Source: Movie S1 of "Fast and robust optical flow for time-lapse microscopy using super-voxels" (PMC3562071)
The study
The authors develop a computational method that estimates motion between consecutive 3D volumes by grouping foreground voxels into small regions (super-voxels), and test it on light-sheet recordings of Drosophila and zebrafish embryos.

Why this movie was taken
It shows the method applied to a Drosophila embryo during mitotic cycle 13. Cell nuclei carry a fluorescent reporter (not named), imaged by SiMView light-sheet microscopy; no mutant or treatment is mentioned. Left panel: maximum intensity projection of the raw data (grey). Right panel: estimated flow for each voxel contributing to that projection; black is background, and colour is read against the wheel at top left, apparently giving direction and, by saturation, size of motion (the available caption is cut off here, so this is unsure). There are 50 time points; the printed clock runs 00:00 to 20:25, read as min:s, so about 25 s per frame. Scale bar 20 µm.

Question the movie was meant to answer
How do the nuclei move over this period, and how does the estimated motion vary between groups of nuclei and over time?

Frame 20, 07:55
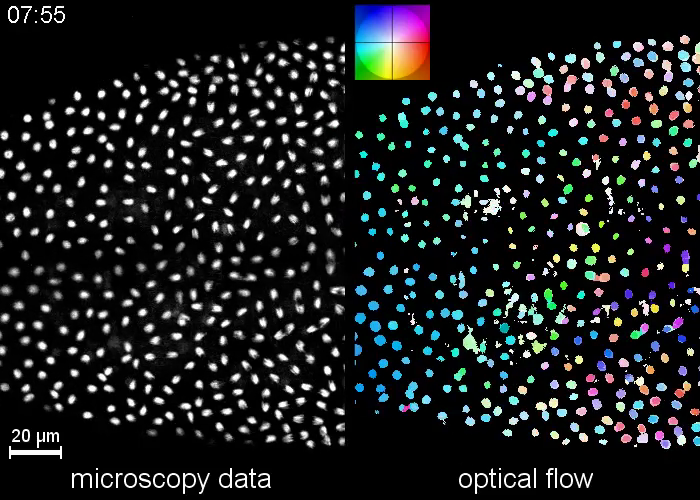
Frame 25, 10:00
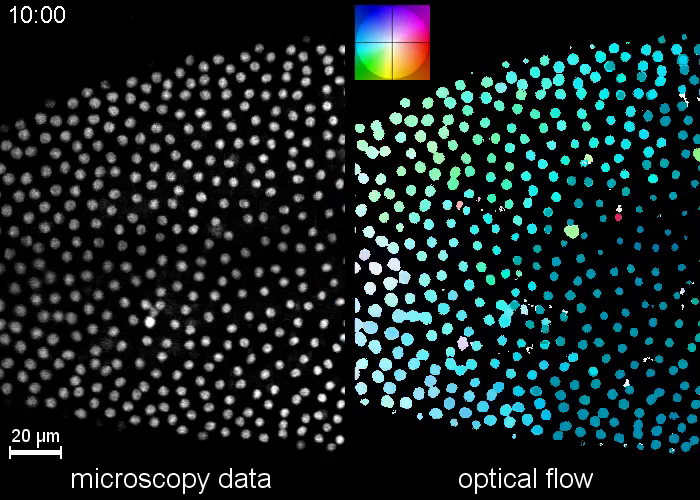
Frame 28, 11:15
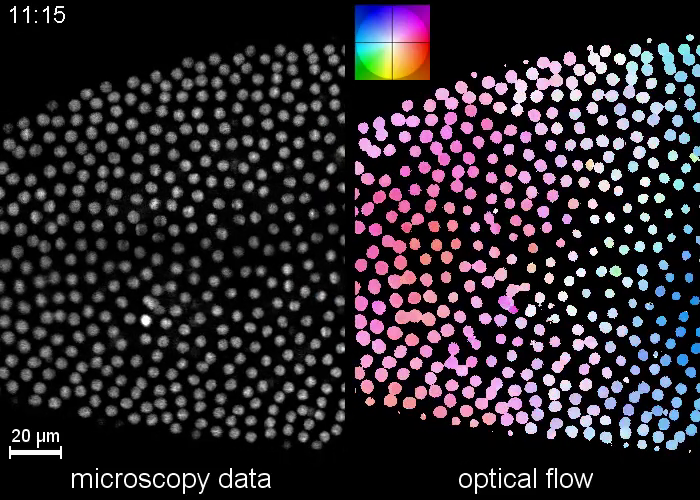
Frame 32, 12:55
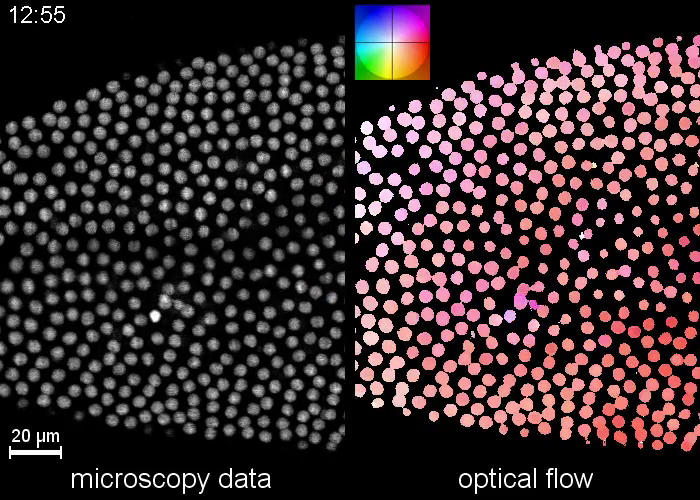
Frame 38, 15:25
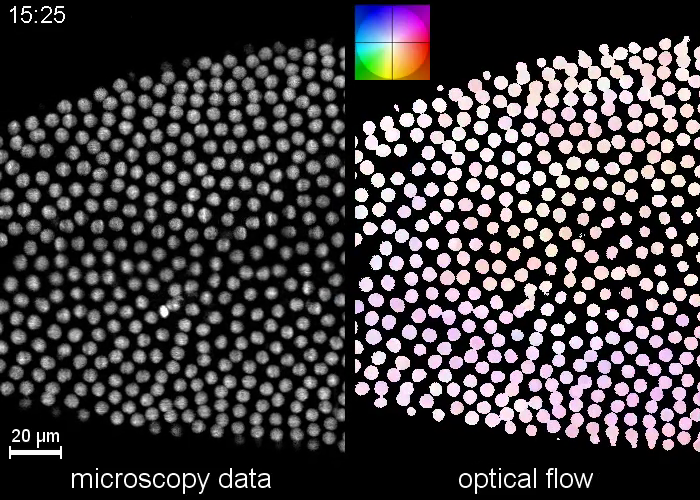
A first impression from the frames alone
Each row reverses at a fixed delay after its own anaphase, but returns only about halfway. Seen: after anaphase the layer moves poleward by about 14-16 µm. The turning point then crosses the field at about the anaphase-front speed (pole side reversing by 10:50, far side by 12:05). The return covers only about 7-8 µm and fades in the same order. Known: post-mitotic nuclear flow with partial recovery has been reported in other embryos. Inference: the constant delay suggests a local timer set at mitotic exit (for example cortical actin recovery) acting on a layer that yields plastically, leaving a displacement of about one nuclear spacing. Passive relaxation of a coupled viscous layer behind a travelling force could give similar timing.

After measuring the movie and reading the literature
Dividing nuclei surge poleward, then partly return
In one fly embryo, after the last division wave before cells form, the layer of nuclei slides about 9-16 µm toward one end and comes back about 7-9 µm; the turning point follows the division wave by roughly 3.5-4 minutes, but not at a fixed delay.

Needed but impossible here: a second embryo, 3D unrolled tracks, an actin or Cdk1 marker, and a local delay of mitosis. Everything below is one embryo and one cycle, and mechanism is untested.

Nuclei of the early fly embryo share one cytoplasm and divide in waves. I tracked 322 of 350 daughters from frame 21 to the end. All 322 slide poleward, turn, and come back more than 2 µm. Displacement is about 11 µm near the pole and 15-16 µm farther away; return is 7-9 µm. Of 246 nuclei away from the edges, none recovers 90% and 242 keep more than 2 µm. The layer is nearly still before mitosis and after frame 40. Drift is ruled out because pole and far sides move oppositely at the same moment, although one of five outline bands did shift as drift would predict.

The reader's "fixed delay" fails as a strict statement. Anaphase runs slowly near the pole and faster beyond; this bend appears in 6 of 6 sectors by two measures. The turning point does not copy it: on average its timing is straight, and it is less bent than window-measured anaphase in 6 of 6 sectors. Delay therefore dips from 247 to 211 s and recovers to 224 s. At a given position a nucleus's anaphase time predicts little: coefficient -0.05 to 0.23 after correction for measurement error, where a timer predicts 1. "Only about halfway" is also uneven: 0.65-0.80 near the pole, about 0.5 at the far side.

Against this reading: single sectors vary (quadratic -0.30 to +0.47); late-dividing places around the circumference also turn late in the smoother measure (r about 0.5) but not in the per-nucleus one; the delay varies by 1.5 frames at most; and my toy model did not reproduce the pattern. A clock started by a later mitotic-exit step remains possible: brightness falls 2.2-2.6 frames before reversal in every bin, with no correlation per nucleus.

The best account is the known yo-yo motion, turned collectively (inference). Idema et al., opened, already report post-anaphase displacement following the wavefront to new equilibrium positions; Lv 2020, seen only through a citation, reports spindle-driven movement and F-actin-dependent return. The source supplement mentions the collective wave, and Figs 1-5 and S1 show no reversal. What may be new is small: front shapes that differ, and recovery that weakens away from the pole.

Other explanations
1. Local timer started at anaphase (reader's idea), about 10%. For: delay varies by only 16-36 s between bin means; circumferential r 0.49-0.52 in one measure. Against: anaphase coefficient near 0-0.3, not 1, once position is included; front shapes differ. A steady delay would not prove a timer anyway, since any response behind a steady front keeps pace with it (inference).
2. Local timer started by a later mitotic-exit step, about 20%, not excluded. For: brightness half-fall precedes reversal by 2.2-2.6 frames in every bin. Against: per-nucleus residual correlation -0.01, and nuclear re-growth gives no constant lag (-0.9 to +0.4 frames); both markers are noisy.
3. Passive relaxation behind a decaying force: a form of the collective reading that cannot be separated here. A toy strip with no reversal clock also turned round behind the front, but its delay grew steadily with distance, unlike the data, and it was not fitted.
4. Whole-embryo drift, under 3%. Against: near and far sides move in opposite directions at the same time (frames 26-28). For: one of five outline bands (160-200 px) rose by about 8 px as a rigid shift would predict; the other four did not, and the lower outline was clipped.
5. Projection or alias, under 5% for the existence of the flow. Foreshortening near the tapering pole may explain part of the smaller displacement there; it acts on distance, so it cannot bend one front and leave the other straight.
6. Plastic yielding versus a new packing equilibrium after nuclear number doubles: not tested.

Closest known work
PMC3813724 (Idema 2013), opened in passages, is the nearest paper opened. Same: after anaphase, nuclei move collectively along the long axis, following the wavefront with a lag, as a 'breathing mode', relaxing over about half of the following interphase to 'new equilibrium positions', so lasting displacement is already reported. Its authors say their model does not predict the large post-anaphase displacements. Left as new: the shape of the reversal front compared with the anaphase front, and return fraction against distance; its figures were not seen, so its kymograph may show part of this.
PMC9259616 (cricket), opened in passages: cites Lv 2020 ('The emergent Yo-yo movement of nuclei driven by cytoskeletal remodeling in pseudo-synchronous mitotic cycles') for spindle-driven movement during a division wave and F-actin-dependent return to original positions. Here return is incomplete. Lv 2020 was not found in open search, so not read; it may contain the timing.
PMC5374399, opened in passages: large anaphase displacements as a tracking problem; no return in the passages read.

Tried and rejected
Drift; alias; nuclear re-growth as clock, SD 1.3-1.8 frames and no constant lag; brightness fall as clock, no per-nucleus correlation; unfitted toy strip, did not reproduce the delay pattern; zebrafish as control. A first script failed on empty windows, fixed in a check. A circumferential instrument estimate (slope 0.06) has no interval and is not relied on. An earlier nucleus-level interval for straightness treated neighbours as independent and was replaced by the sector-block one (-0.19 to 0.22). Cannot be run: other embryos, the opposite pole's front, 3D unrolling, actin or spindle imaging, local mitotic delay, persistence to the end of interphase 14.

